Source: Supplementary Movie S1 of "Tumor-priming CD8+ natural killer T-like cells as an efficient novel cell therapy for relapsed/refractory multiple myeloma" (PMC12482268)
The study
The authors culture human cord blood mononuclear cells with irradiated bone marrow cells from myeloma patients and cytokines, obtain CD3+CD56+ NKT-like cells (TPNC), and compare them with conventional cytokine-induced killer (CIK) cells.

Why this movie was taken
To watch single effector cells with single target cells. IM-9 cells, used as a human myeloma line, sit in a microwell array and effector cells are added. Green is the target, IM-9, labelled with CFSE. Blue is propidium iodide (PI), which enters cells whose membrane is no longer intact. In the matching figure, red is LysoTracker in the effector's lytic granules. A yellow line is said to mark the effector's border. The legend says "TPNC/CIK"; the main text ties the movie to a TPNC. Single panel, epifluorescence, 40x objective. The printed clock (hours:minutes) runs from 00:00 to 02:45, about 3 min per distinct frame (inferred). Scale bar 10 µm.

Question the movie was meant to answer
How does an effector cell behave around an IM-9 cell, and does the IM-9 cell change over this time?

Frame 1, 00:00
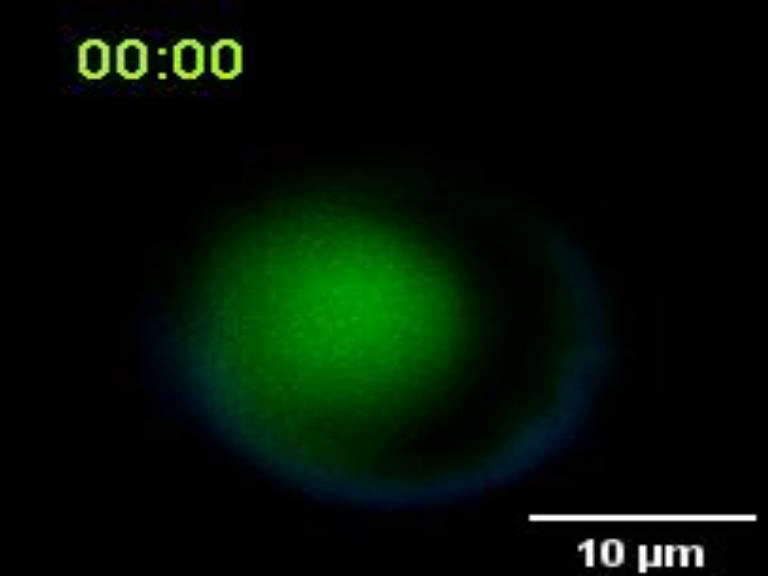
An IM-9 cell, a human B-lymphoid line used here as the myeloma target, is intact at the start. Its CFSE, coupled to proteins throughout the cell interior, fills a rounded body about 12 µm across, and no PI signal marks a nucleus inside it, so its membrane is still keeping the dye out. The faint PI-channel rim curving below and beside the cell lies outside it and is probably the microwell wall, about 20 µm wide, rather than death.

The well confines one target with an effector, so that a single encounter can be followed. CD3+CD56+ killers of this kind generally recognise targets through the T-cell receptor or through NK-type receptors such as NKG2D. They then form a synapse, move their acidic lytic granules to it, and release perforin and granzymes. Perforin opens the target's membrane and granzymes start apoptosis; a membrane that fails for good loses CFSE-labelled protein and lets PI reach nucleic acid.

No effector can be identified yet: neither LysoTracker-marked granules nor an outlined border is visible. The dark part of the well beside the target could be empty or could hold an unlabelled cell, so contact cannot be claimed. This frame is the baseline for whether an effector arrives, stays or leaves, and whether the IM-9 cell then loses its integrity.

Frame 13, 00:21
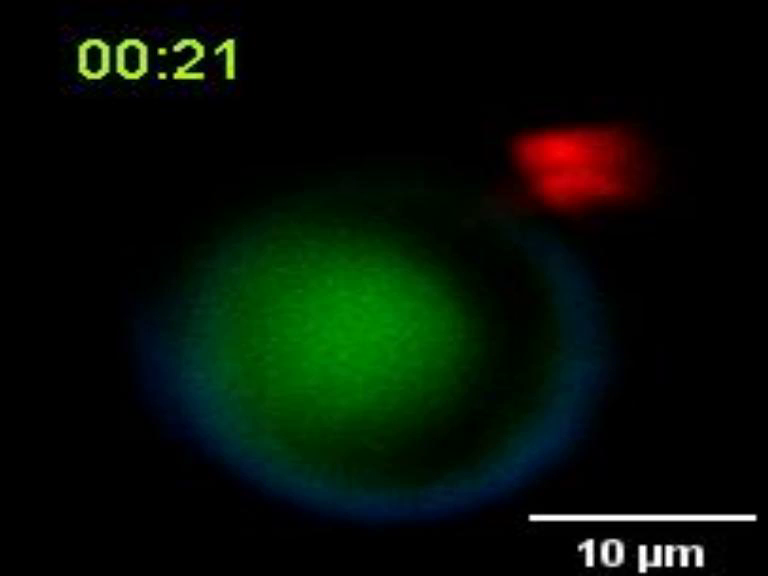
An effector cell has reached the IM-9 cell and is probing it without visibly harming it. Its LysoTracker-marked granules first appear at 00:06, about 2 µm from the target's edge. They are already about 7 µm away at 00:09, come back to about 2 µm by 00:15, reach toward the edge at 00:18, then lie about 7 µm away again at 00:21 as a compact cluster.

The authors label the 00:18 approach granule polarization. In killer lymphocytes, receptor signalling draws granules along microtubules to the centrosome, which docks at the synapse. But the effector's border is unseen, so the whole cell may have crawled back and forth; steps of about 5 µm in 3 min, nearly 2 µm per minute, fit either. The retreat argues against a stable synapse so far, and release of perforin cannot be judged.

The IM-9 cell keeps its shape and most of its CFSE, and no PI-stained nucleus appears, so its membrane still holds. The granules now lie beyond the rim, so the effector is not confined to the well as I assumed.

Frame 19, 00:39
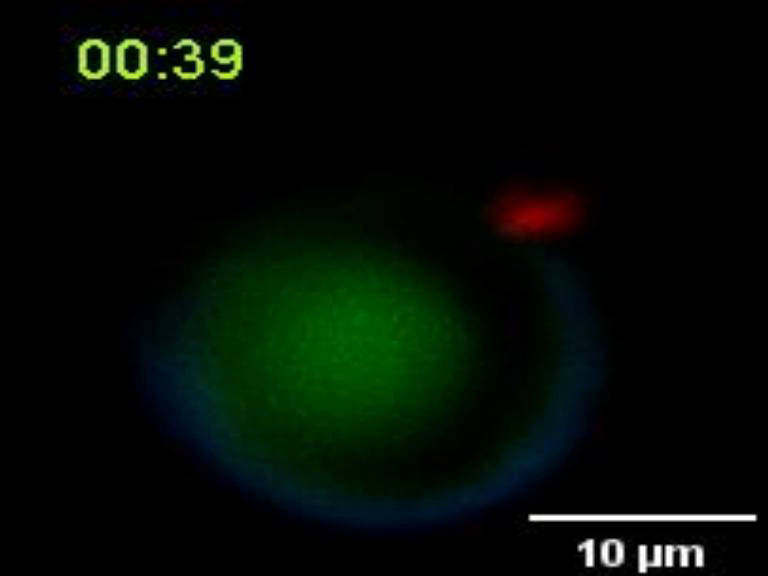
The effector stays beside the IM-9 cell, but its granules swing sideways along the well's edge more than toward the target, so it looks like a cell scanning, not one locked into a stable synapse. They come to about 4 µm from the target by 00:30, then move about 5 µm along the rim by 00:33, back by 00:36 and out again by 00:39, while the gap to the target stays at 4 to 6 µm. With no visible border, this could be granule transport inside an anchored effector or movement of the whole cell.

The LysoTracker-marked cluster also loses about four-fifths of its signal and shrinks from about 4.6 to 3.3 µm long, mostly by 00:30. Convergence would make granules compact, but it should not dim them; granule release, lost acidity, bleaching or a focus shift could. Degranulation is therefore possible, not shown.

The IM-9 cell keeps its outline while its CFSE fades by about a third. That may be bleaching, a focus shift or an early slow leak. No PI-stained nucleus appears, so lethal membrane failure is not evident.

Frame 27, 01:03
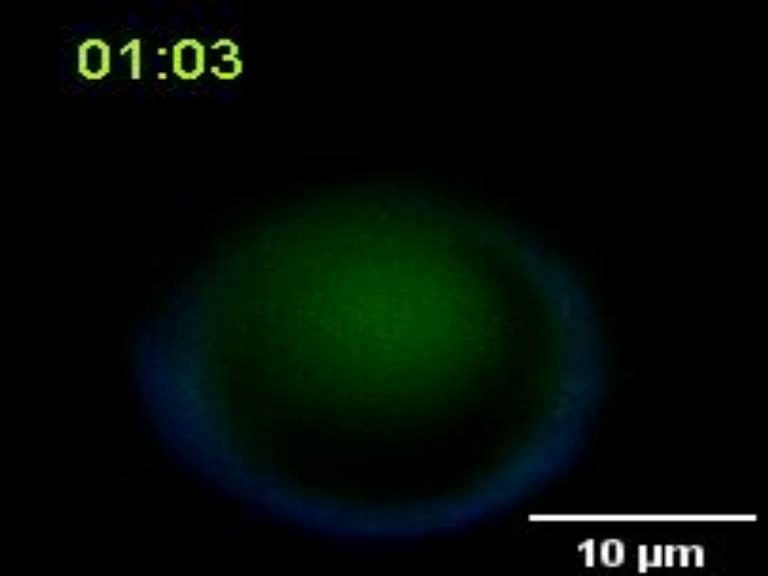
The effector's granules reach the IM-9 cell's margin, their closest approach so far, and the target itself moves about 3 µm toward that side between 00:42 and 00:51. The effector could be pulling its target, or the target could simply have moved in the well.

The LysoTracker-marked cluster dims sharply at 00:42, is bright again at 00:45 and is gone at 00:48. It returns as two small, faint spots at the target's edge at 00:51, nearly fades at 00:54, strengthens slightly at 01:00 and is lost again by 01:03. Because it recovers, complete degranulation cannot explain the first losses. CFSE and the lifeless PI-channel rim also rise at 00:45 and fall at 00:48, so part of this flicker is probably shared focus or illumination. Partial release at the contact remains possible, but the effector may also have crawled over or away from the target.

The IM-9 cell's CFSE brightens by 00:51 together with the rim, so this is not a biological recovery and tells little about the earlier fading. It then dims through 01:03, without clear shrinkage or blebbing. The PI signal strengthens only along the fixed rim, not in a nucleus, so death is still not shown.

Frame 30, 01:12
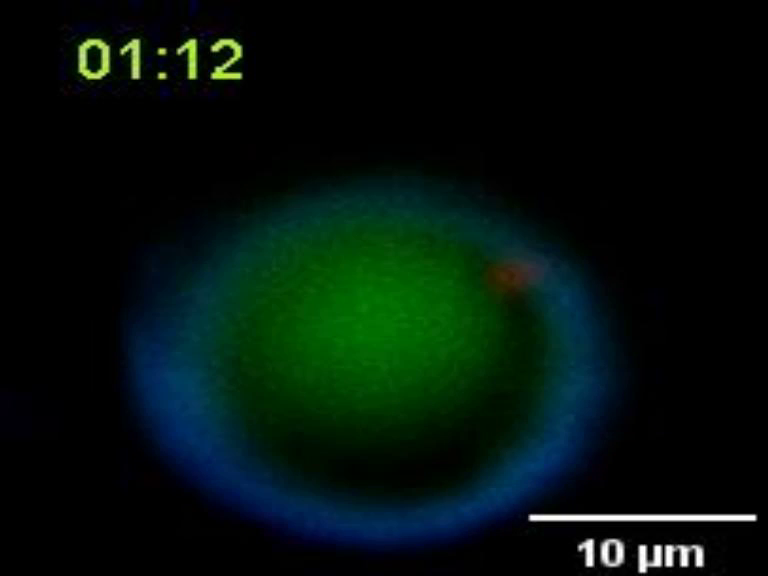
The effector is still armed and again brings its lytic granules up to the IM-9 cell. The LysoTracker-marked cluster reappears bright just outside the rim at 01:06, slides about 2.6 µm around the target by 01:09, then moves inward to its margin by 01:12. Its strong return means that the loss by 01:03 was not complete degranulation, although CFSE and the lifeless rim brighten in the same step, so part of the return is probably focus or illumination.

The cluster loses about half its signal and shrinks slightly, from about 3 to 2.6 µm, as it nears the target, while CFSE and the rim do not dim. Dimming on approach fits an effector crawling over the rim to another depth better than stepwise granule release, though some release remains possible. Less than 1 µm per minute still cannot separate crawling from granule transport, and a lasting synapse is not shown.

The IM-9 cell stays rounded, without blebs or a PI-stained nucleus. Its CFSE swing, shared with the rim, reflects focus or illumination rather than target physiology.

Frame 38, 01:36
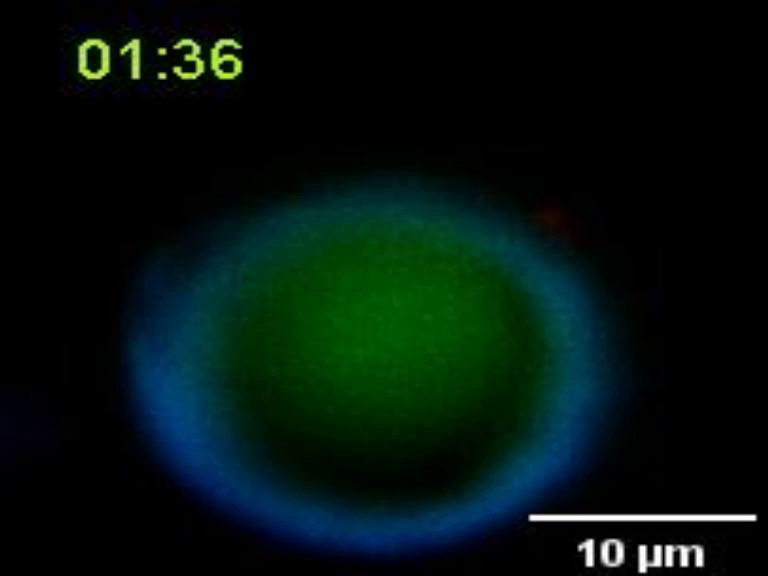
The effector's granules keep approaching the IM-9 cell and leaving it, and no stable synapse is seen. They jump about 5 µm outward by 01:15, where they are bright and about 3 µm across. They are back on the rim by 01:18, about 2 µm short of the target, and stay there until 01:24. Steps of 4 to 5 µm in 3 min probably reflect crawling, though granule transport is not excluded.

The granule signal then almost disappears: a bare trace lies at the target's margin at 01:27, a faint one outside the rim at 01:30, none at 01:33, and a faint remnant just outside the rim at 01:36. Because it is faint even away from the target, position over the rim cannot alone explain the dimming, as I had favoured. Lost acidity, bleaching, partial release or a move out of focus are all possible.

The IM-9 cell's CFSE becomes dimmer and more evenly spread, reaching nearer the rim on the effector's side, while the rim does not dim. Illumination alone therefore does not explain it; a focus shift, bleaching, flattening, or early swelling with leak could. No PI-stained nucleus appears, so lethal membrane failure is still not shown.

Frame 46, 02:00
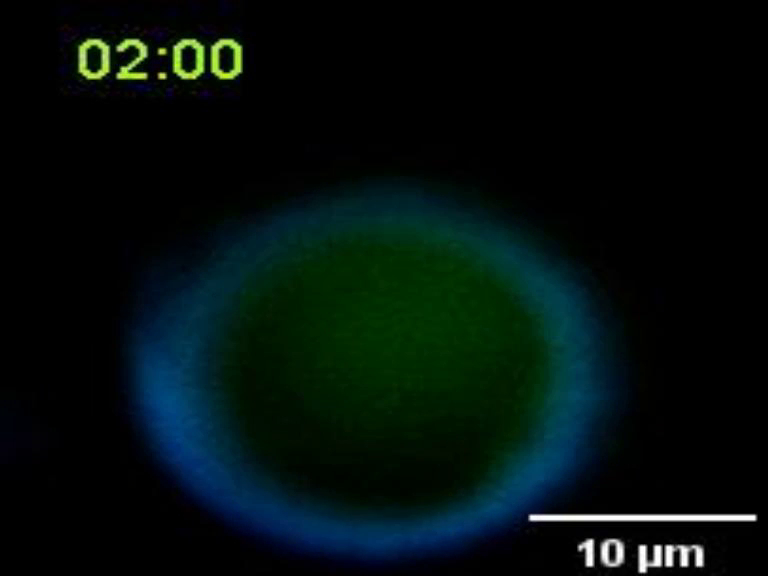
The IM-9 cell is losing its CFSE signal steadily, the most sustained change in the target so far and a possible sign that its membrane is failing. The fall is fastest between 01:39 and 01:45, pauses until 01:51, then continues, leaving slightly over half of the 01:36 signal by 02:00 as a faint haze with no clear cell edge.

The PI-channel rim stays nearly as bright and as sharp overall, which argues against a change in illumination or stage focus, although it dips with CFSE in the last step. The target moving in depth should spread its light, yet the periphery does not gain what the centre loses. Bleaching or leakage of labelled protein therefore fits better. But a pore wide enough for protein should also admit the much smaller PI, and no stained nucleus appears, so lysis remains unproven.

The effector shows a barely detectable LysoTracker trace over the target's margin at 01:39 and none from 01:42 to 02:00. It may have left, moved out of focus or lost granule signal. Delayed damage from its earlier visits is possible, but no lethal hit was seen.

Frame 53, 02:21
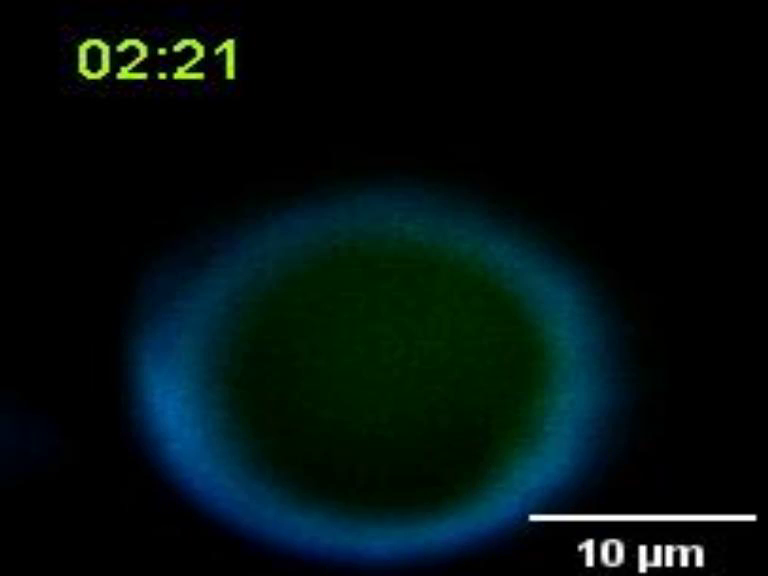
The IM-9 cell goes on losing CFSE signal, and by 02:21 it no longer stands out as a cell. Its signal holds until about 02:03, then falls gradually, most at the centre, leaving a faint, nearly even haze across the well. The PI-channel rim meanwhile brightens slightly, so weaker overall illumination is not the cause. Labelled protein leaking from a failing membrane would spread this way. Bleaching is also gradual, however, and a cell drifting out of focus would flatten too. Still no PI-stained nucleus appears, so death remains unproven.

A very faint LysoTracker signal appears just inside the rim at 02:06, shifts about 2 µm outward onto the rim by 02:09, and is nearly gone at 02:12. It lies on the opposite side of the well, more than 15 µm from the last earlier granules and about 4 µm from the CFSE signal. The same effector could have crawled round in the time since, but a second, unseen cell fits equally well. Such a brief pass shows no lasting synapse. Because the CFSE decline began well before it and does not speed up afterward, this visit probably did not start the loss.

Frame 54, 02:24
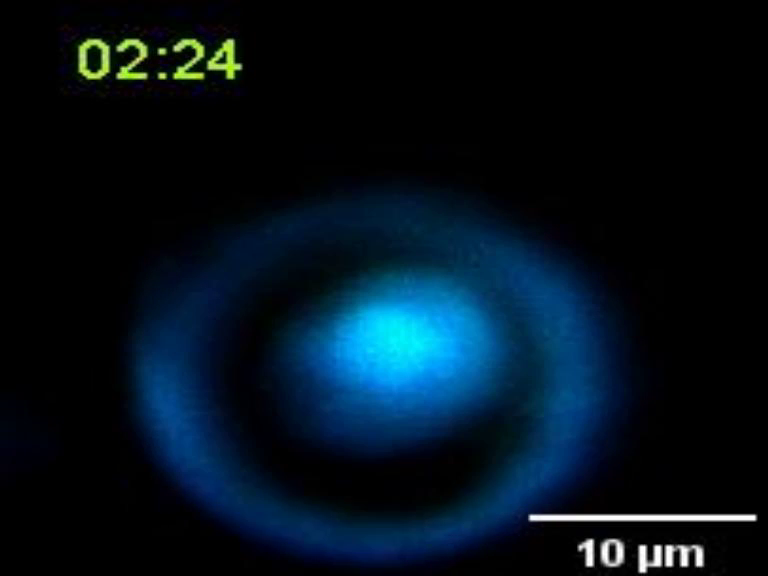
The IM-9 cell has probably lost its membrane barrier: within one 3 min step, PI signal appears where the target lay, as a nearly round body about 11 by 9 µm with an intense core roughly 5 to 6 µm wide. PI brightens on binding nucleic acids, so this fits dye reaching the nucleus and RNA around it. The rim away from the body dims slightly, so stronger illumination is not the cause.

The remaining CFSE haze almost vanishes in the same step, as expected if labelled protein escapes through a large rupture. The slow CFSE decline before it, with PI still excluded, could have been bleaching, focus drift or loss from a cell already dying; the movie does not separate these.

No LysoTracker-marked granules are visible at this moment, so no immediate perforin hit is seen. Late rupture after granzyme-induced apoptosis is plausible, but an unseen hit or spontaneous death also fits. With neither cell outlined, a dying effector over the target cannot be fully excluded.

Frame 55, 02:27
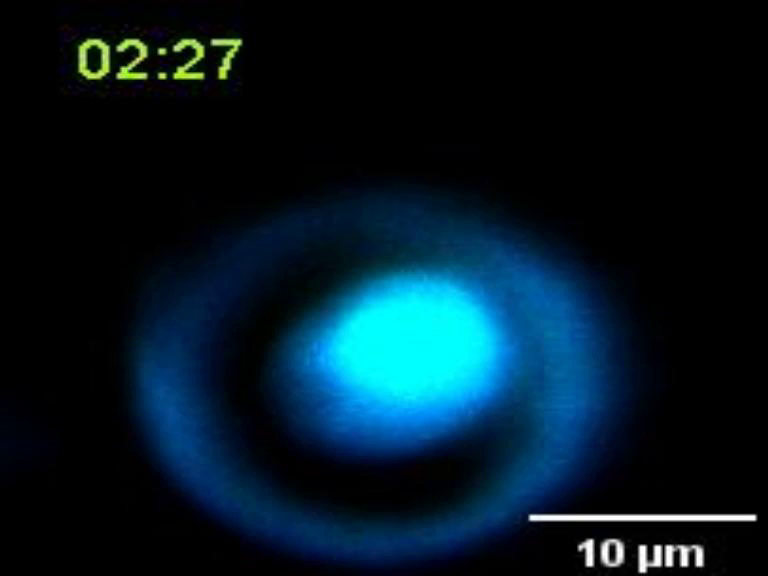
The IM-9 cell keeps taking up PI, so its barrier has stayed open rather than resealing after a brief injury. The PI-bright core grows from about 6 by 5 to 8 by 8 µm at the same brightness and its centre saturates within 3 min, while the fainter zone around it keeps nearly the same outline, about 11 by 10 µm, and the rim away from the body barely changes. Dye therefore seems to be filling a body already there, probably a nucleus with RNA-bearing cytoplasm around it. Saturation exaggerates the core's growth, so nuclear swelling cannot be inferred, and it would hide chromatin condensation or fragmentation.

In other killer-target pairs, sublethal perforin events last about 30 s, judged by calcium [PMC8410835], and perforin doses that deliver granzyme can leave PI completely excluded [PMC3171411]. Sustained, rising staining instead fits lethal permeabilization, whether a direct lytic hit or late rupture after apoptosis.

No LysoTracker-marked granules are visible, so the effector's role remains inferred. The saturated core could also mask residual CFSE, so the protein escape I proposed at 02:24 cannot be checked there.

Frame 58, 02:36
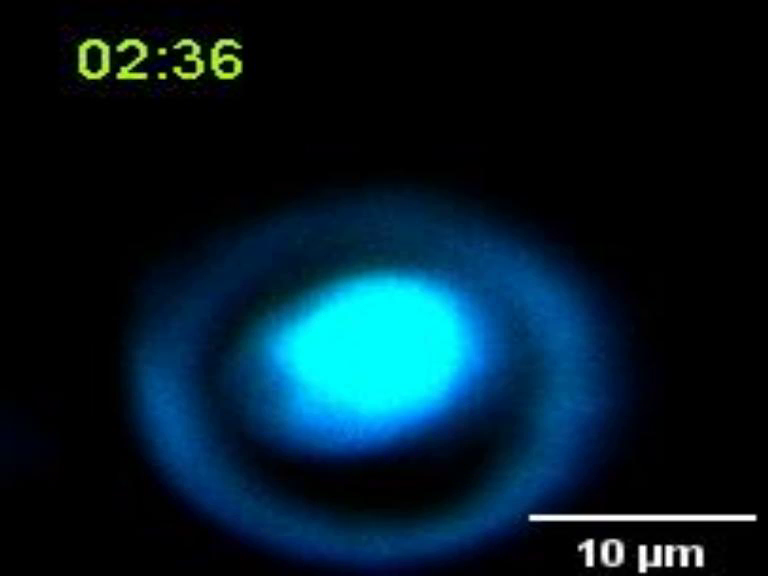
The IM-9 cell is still brightening with PI, now about 12 min after its barrier failed, so nothing suggests that the opening has resealed. The saturated core grows from about 6 by 5 to 7 by 6 µm, spreading into the fainter zone around it, while the stained body widens only a little. Continued dye binding to DNA and RNA explains this better than a swelling nucleus, and the core's edge need not be the nuclear edge, as my last note assumed. The rim away from the body brightens only slightly, so brighter illumination is not the main cause. No blebs or fragments separate from the body, though saturation hides the chromatin, so apoptosis and direct lysis remain indistinguishable.

The stained body also shifts about 1.2 µm within the fixed rim, nearly all between 02:33 and 02:36. An unseen effector could be pushing it, but a dead, unanchored cell may simply drift or turn. No LysoTracker-marked granules appear, so renewed contact is not shown.

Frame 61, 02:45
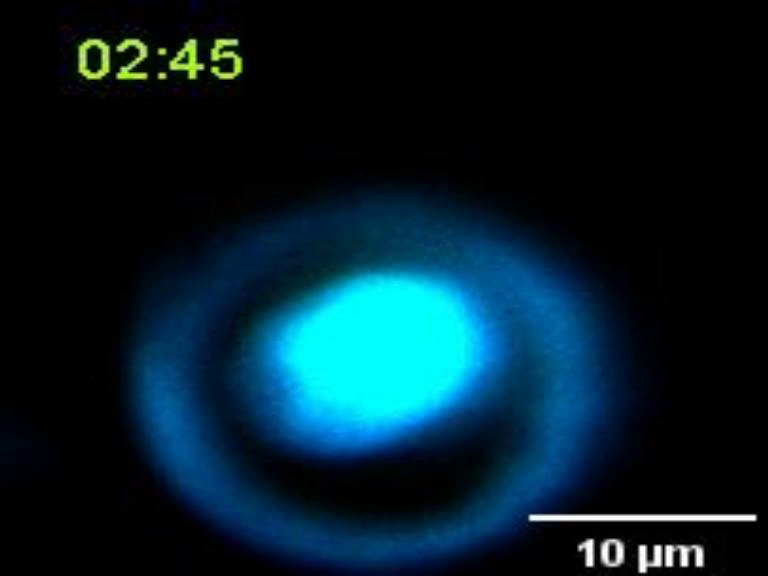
The IM-9 cell ends the movie dead or dying, its barrier open to PI for about 21 min. Its saturated core widens only from about 7.1 by 6.0 to 7.6 by 6.6 µm, proportionally less than in the previous 9 min, while the zone around it brightens slightly. Nucleic acid sites are probably filling up, though saturation hides the true rate, and a brief brightening of rim and body together at 02:42 is shared imaging, not extra uptake. The stained body keeps its outline and position, without visible fragments, so nothing suggests an effector is still pushing it.

No LysoTracker-marked granules return. Granules therefore made repeated brief approaches, with no lasting synapse seen, before the target was permeabilized. The last faint granule signal came about 15 min before PI entry, on the opposite side of the well, so it may not belong to the same effector. I dismissed that visit because CFSE was already falling, but it could still have caused the rupture. Delayed granzyme-driven death is plausible; spontaneous or light-induced death remains possible in one encounter without an effector-free control.

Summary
Killer lymphocytes generally recognise a target, bring lytic granules to the contact and release perforin and granzymes. Perforin opens the membrane and granzymes start apoptosis. Here an IM-9 cell begins intact, filled with CFSE-labelled protein and excluding PI (00:00). From 00:06 an effector, known only by its LysoTracker-marked granules, is beside the target, and the granules come and go in steps of up to about 5 µm per 3 min. They reach the target's margin at about 00:18, 00:51 and 01:12, but no lasting synapse is seen. The target moves about 3 µm toward them between 00:42 and 00:51. Granule signal dims, recovers and dies away by 01:39; part of the flicker is shared with CFSE and the well rim. A faint signal at 02:06–02:09 lies on the opposite side of the well and may be another cell. The target's CFSE falls steadily from 01:39 while PI stays out, from bleaching, focus drift or early loss. At 02:24 PI abruptly stains a body where the target lay, and the CFSE haze almost vanishes. PI staining rises until 02:45 without sign of resealing, which fits lethal permeabilization. Whether apoptosis or direct lysis came first, and whether the effector caused it, remain unproven.

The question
The movie answers this partly. On target fate it is fairly clear: the IM-9 cell excludes PI through 02:21 and has very probably lost its barrier by 02:24, with staining that rises to 02:45. On effector behaviour it is weaker. Frames from 00:06 to 01:36 show granules making repeated brief approaches, and the 00:18 frame carries the authors' claim of granule polarization. The border line in the legend is absent here, so polarization cannot be separated from crawling. In the paper's companion movie, where a border is drawn, the effector's body stays outside the well and reaches over the rim to its target while its granules shift, so an attached effector is possible here too. Granule release is never shown, and no effector is detected at the moment of PI entry. Killing by the effector is plausible, but neither movie is an effector-free control.

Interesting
First, the granules approach repeatedly instead of settling. Cytotoxic T cells can kill solid tumour cells by adding up sublethal hits, but B lymphoma cells are described as dying in a yes/no manner [PMC8410835], so a B-lymphoid target such as IM-9 may not need several hits; the effector may simply be scanning. Confidence is low. Membrane-labelled effectors with a calcium reporter in the target would count perforin hits.

Second, PI enters about 48 min after the main granule visits and 15 min after the faint, unidentified one. This could be late rupture after granzyme-driven apoptosis; in another B-lineage target, T-cell-induced apoptosis was often followed by secondary necrosis with a sudden loss of fluorescent protein [PMC9043813]. I am confident of the delay but not of its cause. A caspase-3 or granzyme B reporter in IM-9, with caspase inhibition, perforin-deficient effectors and targets imaged alone, would test it.

Third, CFSE is largely lost before PI enters. The companion movie shows the same order: CFSE falls to a small fraction between about 01:00 and 01:30, and PI stains the target only from about 01:51–01:54. The repeat could mean an early phase of dying, but bleaching or focus drift could recur too. The target's size does not decide: the PI-stained body, about 11 by 9 to 10 µm, is not clearly smaller than the living cell. Confidence is low. Confocal volumes with annexin V and effector-free wells under the same light would decide.

